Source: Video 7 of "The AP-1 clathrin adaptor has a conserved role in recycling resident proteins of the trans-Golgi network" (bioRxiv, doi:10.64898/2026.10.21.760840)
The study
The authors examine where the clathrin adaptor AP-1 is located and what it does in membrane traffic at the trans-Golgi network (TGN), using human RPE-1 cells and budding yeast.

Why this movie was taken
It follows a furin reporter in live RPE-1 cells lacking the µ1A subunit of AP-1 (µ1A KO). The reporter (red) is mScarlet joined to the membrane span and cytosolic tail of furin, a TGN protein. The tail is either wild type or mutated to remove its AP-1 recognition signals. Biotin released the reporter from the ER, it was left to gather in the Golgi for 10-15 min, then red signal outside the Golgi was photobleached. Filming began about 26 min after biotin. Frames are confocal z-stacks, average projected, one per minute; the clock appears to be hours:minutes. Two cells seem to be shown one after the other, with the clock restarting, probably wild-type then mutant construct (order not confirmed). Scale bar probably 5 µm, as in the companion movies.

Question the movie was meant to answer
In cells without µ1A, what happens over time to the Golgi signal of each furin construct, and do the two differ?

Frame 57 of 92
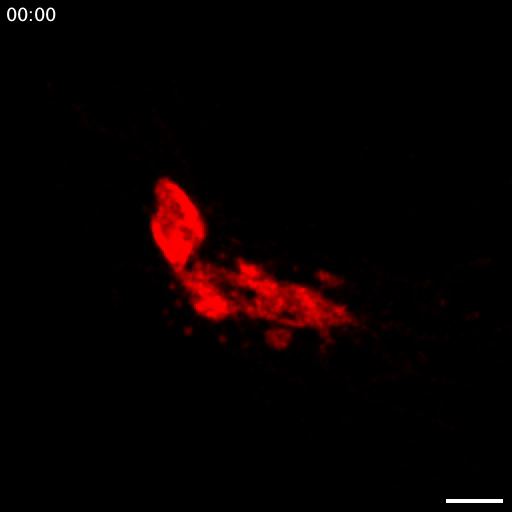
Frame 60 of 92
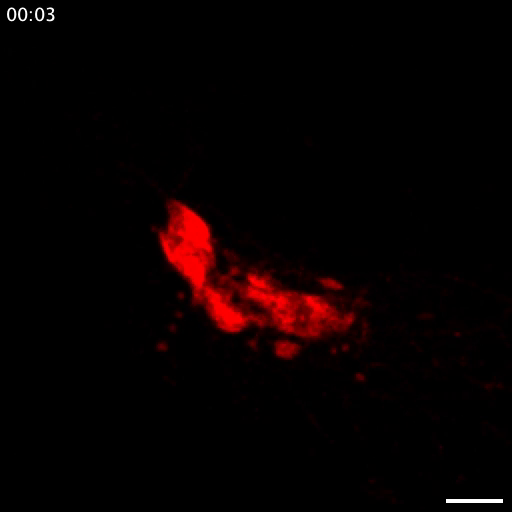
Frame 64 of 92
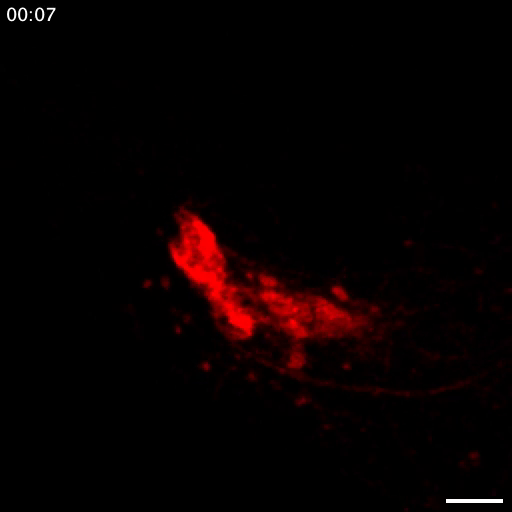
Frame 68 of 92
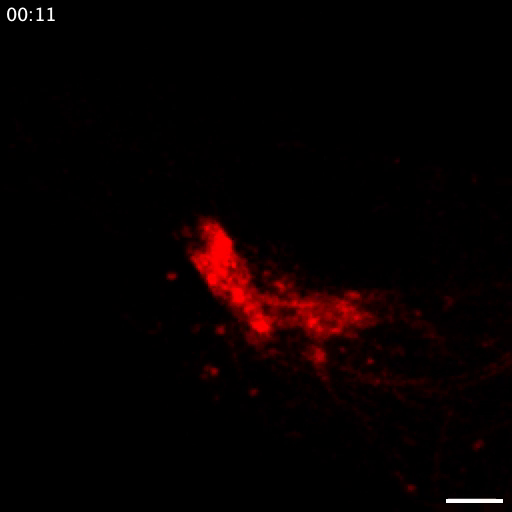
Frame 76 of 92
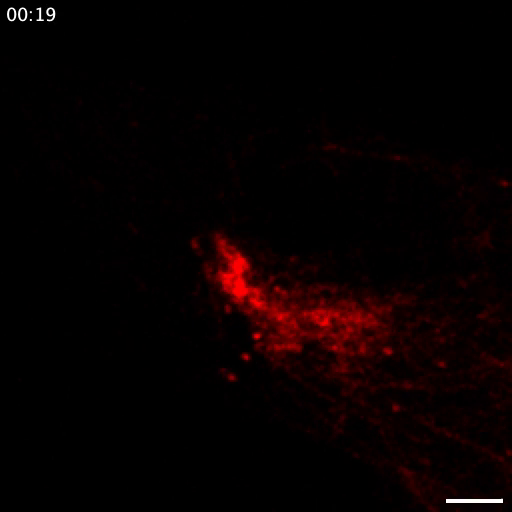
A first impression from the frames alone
Losing µ1A seems to slow exit of a cargo that should not be able to bind AP-1. Seen: mutant furin still has about 60% of its starting signal in the Golgi at 19 min. The µ1A-positive companion cell described in the summary lost about half by 9 min. A cargo without AP-1 signals should not notice loss of the adaptor. Inference: µ1A loss may slow the TGN more generally, for instance by delaying maturation or leaving recycled machinery such as SNAREs or processing enzymes in the wrong place, so KO effects on wild-type furin need not be direct cargo effects. A later stage of cargo arrival at bleaching could give the same delay.

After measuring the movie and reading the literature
Golgi export slows without AP-1, as already reported
A furin reporter that cannot bind the sorting adaptor AP-1 leaves the Golgi more slowly in cells lacking the µ1A part of AP-1 than in normal cells, but the source paper already plots this, states it and suggests why.

Three tests that the causal claim needs are missing and cannot be run on these movies: µ1A rescue, a second knockout clone, and arrival timing for mutant furin. No rescue was found in the text.

What is seen is that mutant furin, stripped of both AP-1 signals, leaves the Golgi more slowly in one µ1A KO cell than in one WT cell. A tracked mask holds 0.80 of the starting signal at 9 min and 0.61 at 19 min in KO, against 0.58 and 0.32 in WT. A moving circle gives half-times of 25.8 and 10.0 min. Tighter masks keep the order. Saturation is similar in the two cells. The WT field loses more total signal, and dividing by it narrows the gap, but the KO cell still keeps 0.76 against 0.46 at 19 min. The first reader's numbers hold for these cells.

A wider slowing is only partly visible in the movies. KO is slower in 2 of 3 WT/KO export pairs: mutant furin and TfR, but not ESCargo, where the KO cell is slightly faster. The group means are slower in KO for all three cargoes (Fig. 1C,E and Fig. 8B,C; 13 WT and 27 KO cells for mutant furin). The KO cell in Video 7 is slower than its group, so it exaggerates the effect. I claim slowing for these three cargoes in this line, not for all secretion.

Late arrival is a weak rival. KO filming began about 6 min later after biotin, ESCargo fills the Golgi equally for 15 min (Fig. 1B), and in Video 3 TfR filling matches in one cell each, within display saturation. Mean TfR filling is slightly later in KO (Fig. 1D).

The cause is untested. KO Golgi signal of STX16, Vti1a and GS15 falls to about a third (Fig. 3D), and tubules form, so a disturbed TGN could export poorly; but golgin-97 and TGN46 are unchanged. The suggestion that wild-type furin's loss is indirect is weakened by fast exit of mutant furin in cells with AP-1 (Fig. 8B).

Nothing is left as new. The authors state the slower mutant departure in KO, link it to their general export delay, say it may be secondary to an altered TGN and keep a forward role open. Stockhammer et al. 2024 reported delayed TfR exit without µ1A in HeLa cells (PMC11567898), which also argues against a clone artefact.

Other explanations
1. Later or less advanced cargo at bleaching (about 10%). Against: KO filming started at about 26 min after biotin vs 20 min in WT, which should favour faster exit in KO; ESCargo accumulation matches for 15 min (Fig. 1B); in Video 3 TfR filling matches in 1 of 1 pair (0.74 vs 0.74 at 3 min, 0.99 vs 1.00 at 15 min; heavy display saturation near the peak limits this). For: mean TfR accumulation is slightly later in KO (Fig. 1D).
2. A peculiarity of the KO clone rather than µ1A loss (about 5-10%). For: no rescue found. Against: the same direction in HeLa KO cells from another laboratory.
3. Cell-to-cell variation as the whole cause (under 5%); it clearly contributes to the size in this movie and may explain Video 2.
4. Saturation, bleaching or mask choice as the whole cause (under 5%). Unequal field loss inflates the gap but does not remove it.
5. A direct forward role of AP-1, or residual AP-1 binding by mutant furin (about 5-10%). The authors leave a forward role open for some cargoes.
The rivals overlap, so the figures are approximate.

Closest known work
Nearest: the source preprint (opened). Same constructs, cells, comparison and suggested cause; nothing is left as new.
PMC11567898, Stockhammer et al. 2024 (opened): AP1µA KO delays Golgi exit of RUSH TfR in HeLa cells (Fig. 7h), with TfR and TNF held in long ARF1/Rab11 tubules. Same: µ1A loss slows secretory cargo exit. Differs: HeLa, Pearson correlation not iFRAP, and no AP-1-signal-mutant furin in the passages read.
PMC11194673, Duncan 2024, commentary on Robinson et al. 2024 (opened in part): AP-1 in recycling, by RUSH; no export-delay test in the passages read.
PMC2845799, Robinson et al. 2010 (abstract opening only): acute AP-1 rerouting, relevant to direct versus long-term effects.
PMC10017364 (abstract opening only): AP-1 supports EGFR export through a tyrosine, a signal-dependent case.
Takiguchi et al. 2026, cited for tubulation, was not found under that name in my searches and was not opened.

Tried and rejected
Adaptive largest-component masks broke on fragmented ribbons and were not used. A check takes the colour maximum, which mixes in GalNAc-T2 for Videos 2-4; only red-channel values were used there. The a check tracker jumps in Video 6 wild-type furin and Video 8 (false half-time near 2 min), so those values were dropped. Video 8 wild-type CPD has a tracking or field artefact near 19 min and was not used. Saturation does not explain the ESCargo exception: it is greater in KO (55% vs 25%), which would make KO look slower. My earlier remark that the KO Golgi looked swollen was unmeasured and is withdrawn. Bleaching was not measured independently; field-normalisation is only a partial substitute.

